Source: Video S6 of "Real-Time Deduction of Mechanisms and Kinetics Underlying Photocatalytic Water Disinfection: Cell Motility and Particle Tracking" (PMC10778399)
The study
The authors film E. coli in water with titanium dioxide (TiO2) nanowires, a photocatalyst activated by UV-A light, and use particle tracking to measure swimming during treatment. They also count viable cells by plating.

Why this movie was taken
It is the "after" recording of the dark control, in which cells are kept with the nanowires but without UV-A; treatments lasted 60 min. Wild-type strain AW405 was washed and suspended in deionized water in a dish whose bottom was coated with dried nanowires, under a coverslip at room temperature. Single-panel phase-contrast view (methods state a 10× phase objective), no fluorescent marker. Cells and nanowires are both in view and can look alike in phase. In tracking, cells averaging under 6 µm/s were not counted as motile. Scale bar 10 µm; 150 frames, frame interval not stated.

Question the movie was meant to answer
After time with the nanowires in the dark, what movement do the bacteria show, and how do they behave near the nanowires?

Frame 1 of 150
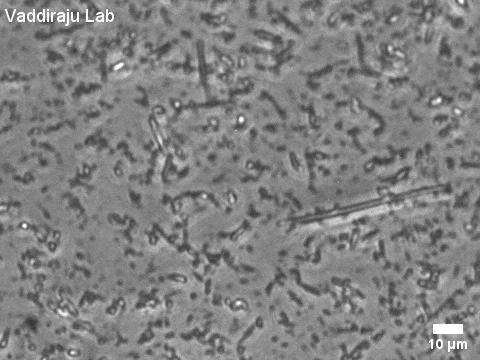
Wild-type E. coli AW405 shares this dish with a bed of dried TiO2 nanowires, and the question is what the cells can still do after a period with that material in the dark. A healthy cell swims by spinning several flagella, each driven by a rotary motor that runs on protons flowing in across the inner membrane. Counterclockwise rotation bundles the flagella for a run, while clockwise rotation of one or more motors breaks the bundle and makes the cell tumble. In deionized water without nutrients, cells must power this from internal reserves. Without UV-A, TiO2 should generate few reactive oxygen species, so the control isolates starvation, low osmolarity, and physical contact or adhesion to the wires.

At this moment the cells and wires are crowded together near the coated bottom. The straight object nearly 60 µm long is far too big for an ordinary cell and is probably a wire or bundle of wires. The many short dark rods and dots, a few micrometres or less, fit the size of single cells, but wire fragments could look the same. Small bodies touch the large wire, though one frame cannot show whether they are attached cells. Only displacement over coming frames can separate swimmers from stuck cells and debris.

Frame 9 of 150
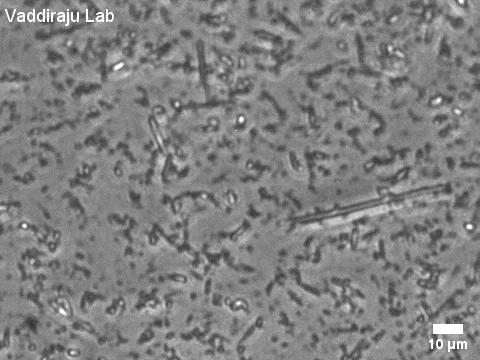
Many cells are swimming. At least sixteen small dark bodies travel steadily through the crowd at a median of about 0.3 µm per frame, the fastest near 0.5, while several hundred rods, dots and wires around them stay put. The swimmers head in different directions, so they are driving themselves; flow would carry them together. Their flagellar motors must therefore still be running on a proton gradient after the dark period. The swimmers are small and faint beside the settled bodies, which makes them easy to miss.

One small body near the middle of the field circles a fixed point, covering almost half a turn on a circle about 3 µm across. It is probably a cell held at one place by a flagellum or a pole while its motor turns. Other movement is local: a rod beneath the large wire swings slightly toward upright, elongated bodies in a loose cluster change orientation, and a body beyond the wire's far end brightens within the first few frames. Such rocking could be passive. The frame interval is unknown, so speeds cannot be put in µm/s.

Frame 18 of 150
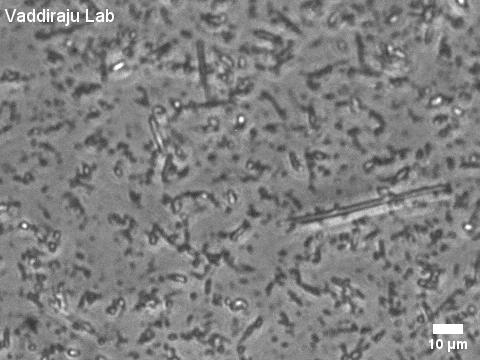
About twenty cells keep swimming through the settled crowd, and one of them now leaves the neighbourhood of the large wire. Around frame 12 to 13 a small dark cell appears at the wire's edge, about halfway along it, and moves off into the field at roughly 0.5 µm per frame. Either it had been in contact and left, or it swam across the wire and was hidden by the wire's strong contrast; the frames do not show which. In both cases closeness to TiO2 did not hold it.

The circling body completes its first turn, about 18 frames after the start, always in the same sense. Thermal rocking would go back and forth, so this steady rotation points to a motor working against a fixed attachment. In other work, E. coli tethered to glass by a flagellum turn this way and report motor speed directly (PMC6079164).

The small bodies lining the large wire and most of the other rods stay in place. They are probably wire fragments and adhering cells, and their stillness does not describe the swimmers among them.

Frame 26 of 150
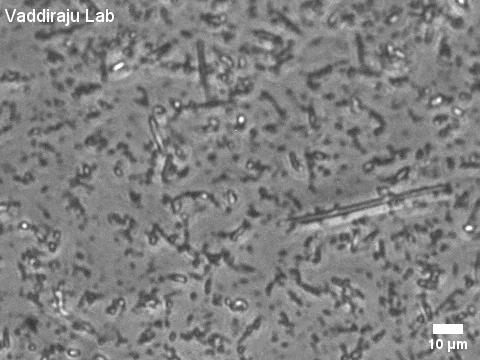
The swimmers continue, again about twenty, and they differ in pace: some cover about 0.2 µm per frame and the fastest more than 0.5. One fast cell above the large wire keeps almost the same heading throughout, which is the mark of a run with the flagella bundled. Motor speed in E. coli rises in proportion to the ion-motive force across the membrane (PMC8076557), so the spread could reflect different energy reserves. It could equally reflect different numbers of flagella, or cells swimming at an angle to the focal layer.

The circling body has now gone about 1.4 turns without reversing. A motor that switched direction would be expected to reverse it, so this one has kept one sense so far.

In the loose cluster away from the wire, an elongated body brightens as a narrow, upright shape, and the rod beneath the large wire changes contrast without leaving. These long objects may be wires rocking on a flexible hold, and they say little about the cells. The bodies along the large wire stay where they are.

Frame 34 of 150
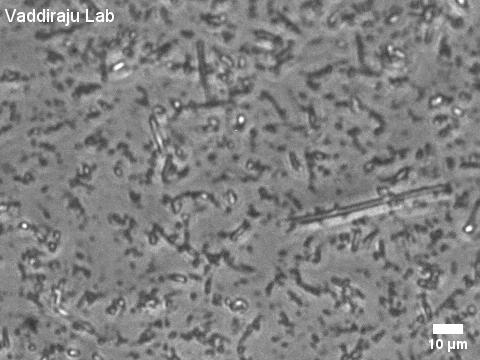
Swimming cells now enter as well as leave the field: two come in across one side around frames 29 to 31, and another goes out at the opposite side by about frame 33. The swimmers are therefore part of a population that keeps exchanging with its surroundings, and the layer near the wires is not a trap for them. About twenty cells move at a median of 0.3 µm per frame, in directions that do not agree with one another.

Two states exist side by side. The settled bodies, including those along the large wire, hold their places, while the swimmers pass close to them without stopping. In other work, fimbriae and flagella can help E. coli bridge the electrostatic repulsion that is long-ranged in low-salt water, so some cells here have probably attached; the swimmers have not. Immobility does not show that cells are dead, which requires the plate counts.

The circling body reaches nearly two turns. The loosely held rod beneath the large wire loses its bright centre and stays put.

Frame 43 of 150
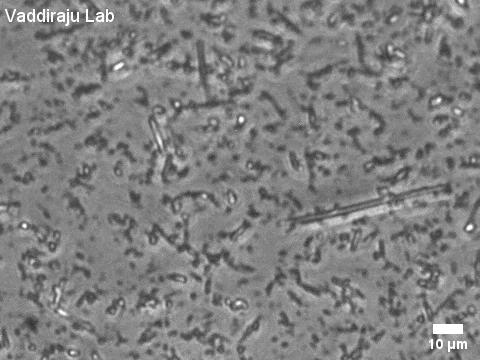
The cells keep swimming in deionized water without food, which shows that internal reserves still support the proton gradient their motors need. More than twenty move at about 0.33 µm per frame. One swims across a settled dark body around frame 40 and carries on along its path, so it probably travels just above the attached layer. The cell that left the large wire's edge continues away from it.

The wires could have harmed cells even in the dark. On films of upright TiO2 nanowires, E. coli suffered membrane damage without light although no reactive oxygen species formed, and the authors blamed physical puncture (PMC6757029). A leaking inner membrane could not hold a proton gradient, so the swimmers here have evidently escaped such damage. The wires in this dish are a dried, loose coating, which may matter. The movie says nothing about damage to cells that are not moving.

The circling body passes 2.3 turns in the same sense. The bodies along the large wire hold their places, and the rod beneath it changes only slightly.

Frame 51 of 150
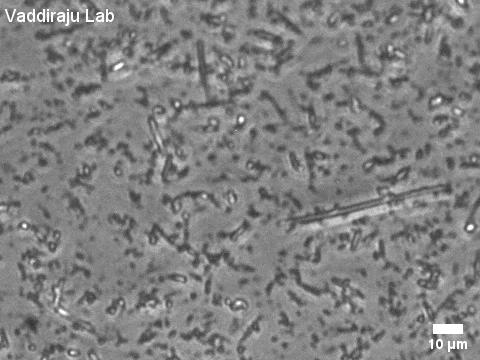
The swimmers are now clearly separated from drifting bodies by the distance covered. Three cells followed from the first frames have each gone more than 20 µm, along nearly straight or gently curved paths, in about 50 frames. Brownian motion would make such a cell wander around its start, with displacement growing only with the square root of time. Steady progress on one heading needs thrust, so these cells have working motors and bundled flagella.

Whether they exceed the study's 6 µm/s motility cutoff depends on the unknown frame interval: at 0.3 µm per frame a cell would pass it if the recording ran at 20 frames per second or faster.

The circling body has made almost 2.8 turns, about 18 frames for each. Most of the settled rods keep both position and angle, so those that are cells are probably held along the body or at several points. Such contact would hide a working motor, because the body could not turn against it. The small bodies along the large wire remain in contact with it.

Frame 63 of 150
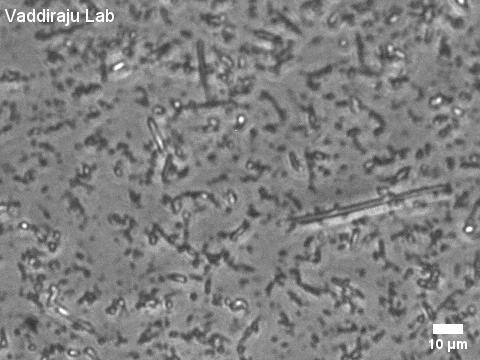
Two swimmers meet in open water among the settled bodies: they approach from opposite sides, come within about a body length around frames 56 to 58, and then separate, one continuing down its original path and the other up its own. Neither sticks or stops. Cells at slightly different depths could simply pass over one another, so this may not have been a contact. It does show that both were under their own power, since one flow could not carry them in opposite directions.

Altogether more than twenty cells swim at about 0.3 µm per frame, and the circling body passes 3.5 turns without reversing.

In the loose cluster, the narrow upright body now leans the other way, its lower part shifted by about a micrometre, and the rod beneath the large wire regains its bright centre. Their close neighbours do not move, so these bodies are held more flexibly. They swing irregularly, unlike the steadily circling body, and thermal rocking remains the better reading for them. The bodies along the large wire keep their contacts.

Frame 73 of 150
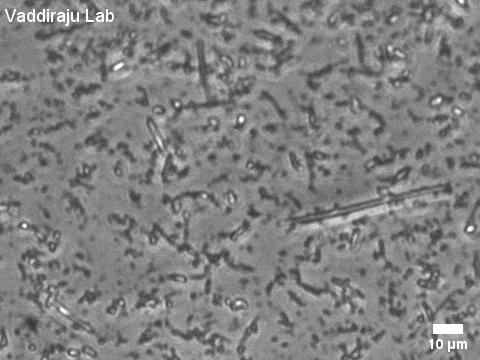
Nearly halfway through, the layer holds two populations: about twenty-five cells swimming at once, at a median of 0.3 µm per frame, and a much larger number of settled bodies that do not move. Some of the settled bodies are wires and wire fragments, so the motile share of the cells cannot be counted from these frames.

One swimmer is on course for the large wire and has closed to about 7 µm, still at 0.35 µm per frame and without turning aside. What it does on arrival bears directly on the question of adhesion.

The circling body reaches four turns. Its pace has been nearly even, about 18 frames per turn, as expected of a motor under a steady load; thermal motion would not keep one sense for four turns. By contrast, the bright body beyond the wire's far end stays in place, and the elongated body in the loose cluster looks shorter and dimmer at its usual spot. Both lack sustained rotation, and either could be a wire fragment.

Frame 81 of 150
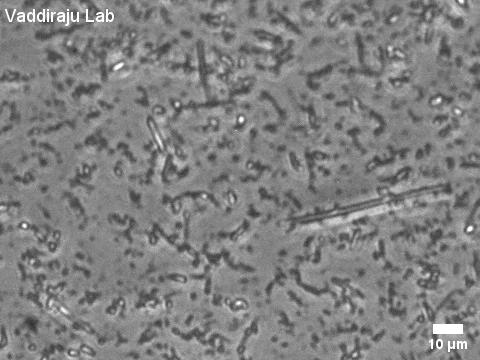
Cells continue to swim, about twenty-two of them, and one changes course by roughly 50° around frame 75 before moving on. A brief reorientation between two straight stretches is what a tumble does, when one or more motors reverse and loosen the bundle. If that is the cause here, this cell's motors can still switch as well as turn. A glancing contact with a settled body could also deflect it, because the area is crowded.

The swimmer bound for the large wire keeps its heading and comes closer. The circling body has gone about 4.4 turns, again without reversing.

The rod beneath the wire narrows and loses some of its bright centre, and the body in the loose cluster loses its clear upright outline. Their close neighbours stay equally sharp, so small tilts on a flexible hold are likelier than a focus change. The bodies along the large wire stay attached, which says that some contacts in the dark last; it does not say that arriving cells must stick.

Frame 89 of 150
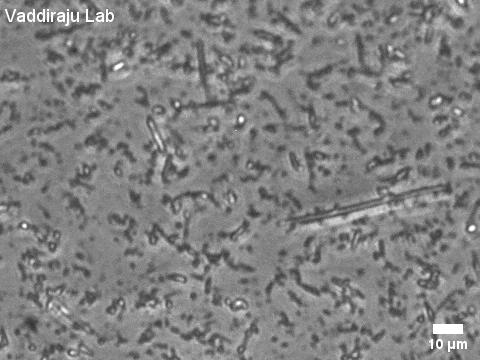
Two encounters are under way. One swimmer has reached within about 3 µm of the large wire without slowing or turning, and another runs up to the circling body, so that by frame 88 the two nearly overlap. Both arrived under their own power, the second after swimming tens of micrometres from the neighbourhood of the wire. About eighteen cells swim in all, and the circling body is near its fifth turn.

Against this, the bright body beyond the wire's far end shows what weak, local movement looks like. It shifts away from the wire by about 0.8 µm while the wire tip and nearby rods stay fixed. It sits at the end of a dark line several micrometres long, probably a wire fragment or a chain of cells, and the shift fits a small swing about that attachment. Thermal motion or weak flow could cause it. My suggestion that it had settled into a new stable position looks too strong.

The rod beneath the wire regains its bright centre in place.

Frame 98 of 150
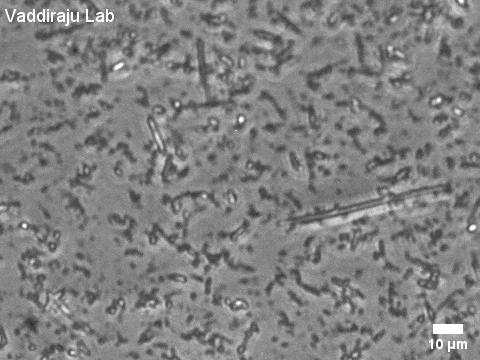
The swimmer at the large wire goes into the wire's bright and dark fringes without stopping. Its dark spot fades between frames 90 and 94, and by frame 98 a bright spot lies on the line of its path. In phase contrast a small cell can reverse its contrast against a thick, bright-edged object, so this is probably the same cell passing over or beneath the wire.

The other encounter resolves too. The swimmer and the circling body overlap around frames 90 to 92, and by frames 96 to 98 they are apart: one body heads away on a course about 25° from the arriving swimmer's, and one goes on circling. The circling covers only about 0.3 turn here, where half a turn has been usual. A collision could have slowed it, but two overlapping spots also blur the position, so the slowing is uncertain.

Elsewhere about twenty cells swim as before. The loosely held rod beneath the wire loses its bright centre near the end, and the bright body beyond the wire's far end moves little further.

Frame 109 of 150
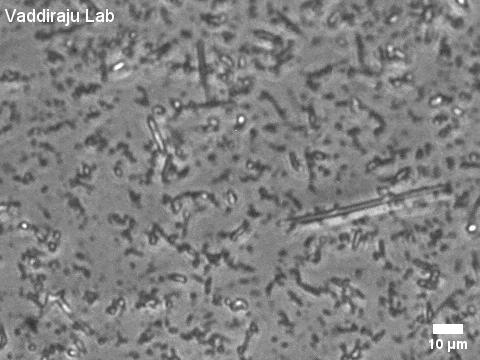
The cell comes out on the other side of the large wire. A dark spot returns there between frames 100 and 104 and continues along nearly the same heading, at about 0.32 µm per frame compared with 0.35 before the crossing. The wire neither captured it nor turned it back, so a free swimmer can pass TiO2 in the dark without adhering. It may have swum above the wire without touching it; the view from above cannot tell.

In other work, E. coli swimming along a surface strewn with bead-sized obstacles often met them in forward-scattering events, leaving quickly with little loss of speed or heading, although head-on meetings could hold them for longer (PMC6739365). This crossing resembles the first kind.

The circling body is back to its usual pace and nears six turns, so any slowing during its encounter did not last. The bodies already lining the large wire keep their contacts, which suggests lasting differences between attached and free bodies. In the loose cluster, two elongated bodies now form arms meeting at a point.

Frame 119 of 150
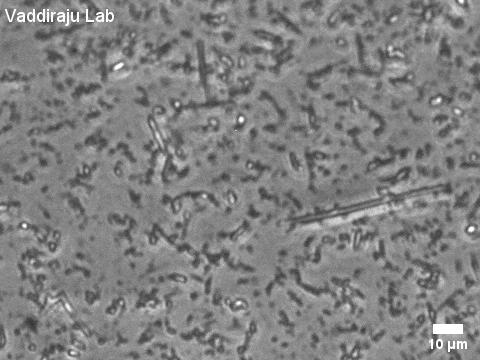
One swimmer slows almost to a halt among settled bodies. It had travelled about 20 µm inward from the edge of the field, and from about frame 113 it moves less than 0.1 µm per frame. This could be the first step of attachment, a cell swimming nose-on against an obstacle, or a cell turning up out of the plane. In other work, head-on meetings with obstacles make E. coli linger before leaving, often in a new direction (PMC6739365). The neighbours it stopped beside may be cells or wire fragments.

Most of the others do not slow: twenty-seven cells are followed at a median of 0.33 µm per frame, the most so far. One of them turns by about 65° around frame 117, possibly a tumble. The cell that crossed the large wire keeps moving away from it, and the circling body passes 6.4 turns.

The bright body beyond the wire's far end eases back by about half a micrometre, so its earlier outward swing has partly reversed. That fits a flexible attachment with limited reach.

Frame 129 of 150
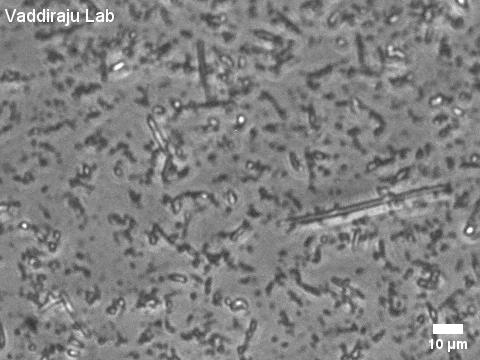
The stalled swimmer stays beside the settled bodies until about frame 125 and then fades from view, probably by leaving the focal layer. It therefore was not firmly attached: the pause lasted a dozen frames or so. Meanwhile the cell that crossed the large wire bends its course by about 50° around frame 122, several micrometres beyond the wire and close to the rod beneath it, and keeps swimming. Contact with the rod or a tumble could each explain the bend.

About twenty-eight cells swim at a median of 0.32 µm per frame, and the circling body completes its seventh turn, still without a reversal.

The bright body beyond the wire's far end edges inward by roughly 0.7 µm, while the dark line leading to it broadens. They now look like one object about 10 µm long where visible, longer than an ordinary E. coli cell and probably a tilted wire fragment. Passive wires can evidently rock, so rocking is no evidence of motor activity here. The long straight paths and the steady circling are.

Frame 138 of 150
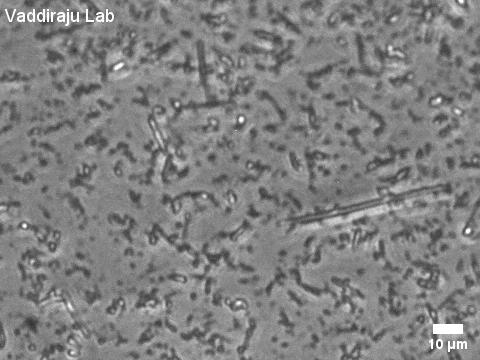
Two more swimmers now bear down on the large wire. One has followed a long arc since the first frames and has covered about 65 µm; the other has come slowly and steadily toward the wire's middle. Each is within about 5 µm of it and neither turns aside.

The first cell's path bends gradually clockwise in this view, by about 50° in all, with no sharp corner. In other work, E. coli swimming along a surface circle clockwise when viewed from above, because the body and the flagellar bundle rotate in opposite senses beside the wall (PMC12442700). A gentle bend of this kind is probably the same effect, and it would place the cell near the coated bottom, though one curved path could also arise by chance.

The circling body reaches 7.5 turns, and about twenty cells swim in all. The bright end of the elongated object beyond the wire's far end slides about 0.6 µm toward the wire, past where it sat before its outward swing. A wire fragment on a flexible hold remains its likeliest identity.

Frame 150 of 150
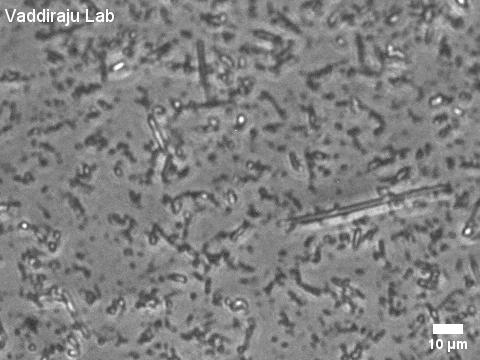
A second cell crosses the large wire. The long-arc swimmer reaches it, fades from view around frames 145 to 147, and reappears on the far side by frames 148 to 150, still moving. It has gone about 70 µm in a straight line from where it was first seen. The slower swimmer arrives at the wire's edge and fades there by the end, so its fate is not shown. The circling body finishes with just over eight turns, all in one sense.

Across the movie, then, E. coli kept in the dark with TiO2 nanowires still swim: about twenty cells at any moment hold steady courses through the field, and two are seen to pass the large wire without sticking. Their motors, proton gradient and flagella therefore survived the wait in deionized water beside the wires. Many other bodies stay attached or settled, including those along the large wire, and which of these are cells, alive or dead, is not shown. Plate counts answer viability, and the "before" recording would show whether the motile share has changed.

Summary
E. coli swims when proton-driven motors spin its flagella, and after dark exposure to TiO2 nanowires many cells here still do. About twenty at a time cross the field among several hundred settled bodies, at a median near 0.3 µm per frame, with the fastest above 0.5. They head in different directions and hold their courses, so neither flow nor Brownian motion explains them; one covers about 70 µm. One body near the middle of the field circles a fixed point on a circle about 3 µm across, just over eight turns in one sense, probably a cell held at one place with a running motor. Swimmers enter and leave the field, turn, and occasionally pause. Two pass the nearly 60 µm wire without sticking (frames 90 to 104 and 145 to 150). Most other bodies, including those lining that wire, stay fixed; some are wires, and a few elongated ones rock in place. No times in seconds can be given.

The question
Largely answered. After the dark period the bacteria show vigorous directed swimming, and near the nanowires the swimmers mostly keep going: a cell leaves the large wire's edge around frame 12, and two cross the wire with no clear change of course. Followed in the same way, the recording of cells after UV-A (Video S2 by file order) shows almost no runs, only two weakly drifting bodies against more than sixty swimmers here, while the recording that file order suggests is the dark "before" (Video S5) shows swimmers at a similar pace. So loss of motility in this study goes with UV-A, and not with waiting beside the wires. What is not shown is the motile fraction, since settled cells and wire fragments look alike, or whether the settled cells are alive. The 6 µm/s cutoff cannot be applied without the frame interval; 0.3 µm per frame would pass it at 20 frames per second or faster.

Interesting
First, swimmers cross the large wire without being caught (frames 90 to 104, 145 to 150), while other small bodies stay along it throughout. I am fairly sure of the crossings, although contrast is lost over the wire. Cells may pass above it without contact. Tracking in depth, with fluorescent cells, would show whether they touch.

Second, the circling body keeps one sense for eight turns, about 18 frames each, with a brief possible slowing when a swimmer overlaps it near frames 90 to 92. I am sure of the rotation, less of the slowing or of how it is held. Filming at a known rate, with labelled flagella, would tell a motor tether from a stuck pole.

Third, curved paths bend clockwise in this view more often than the other way (29 against 13 of 49 long tracks), which would fit the known circling of E. coli beside a surface (PMC12442700). The bias is modest. Comparing tracks at several heights above the bottom would test it.

Fourth, a slender object about 10 µm long near the field's edge becomes more upright by roughly 20° between frames 1 and 109, mostly after frame 63. It could be a wire or a chain of cells pivoting passively; a membrane stain would identify it.

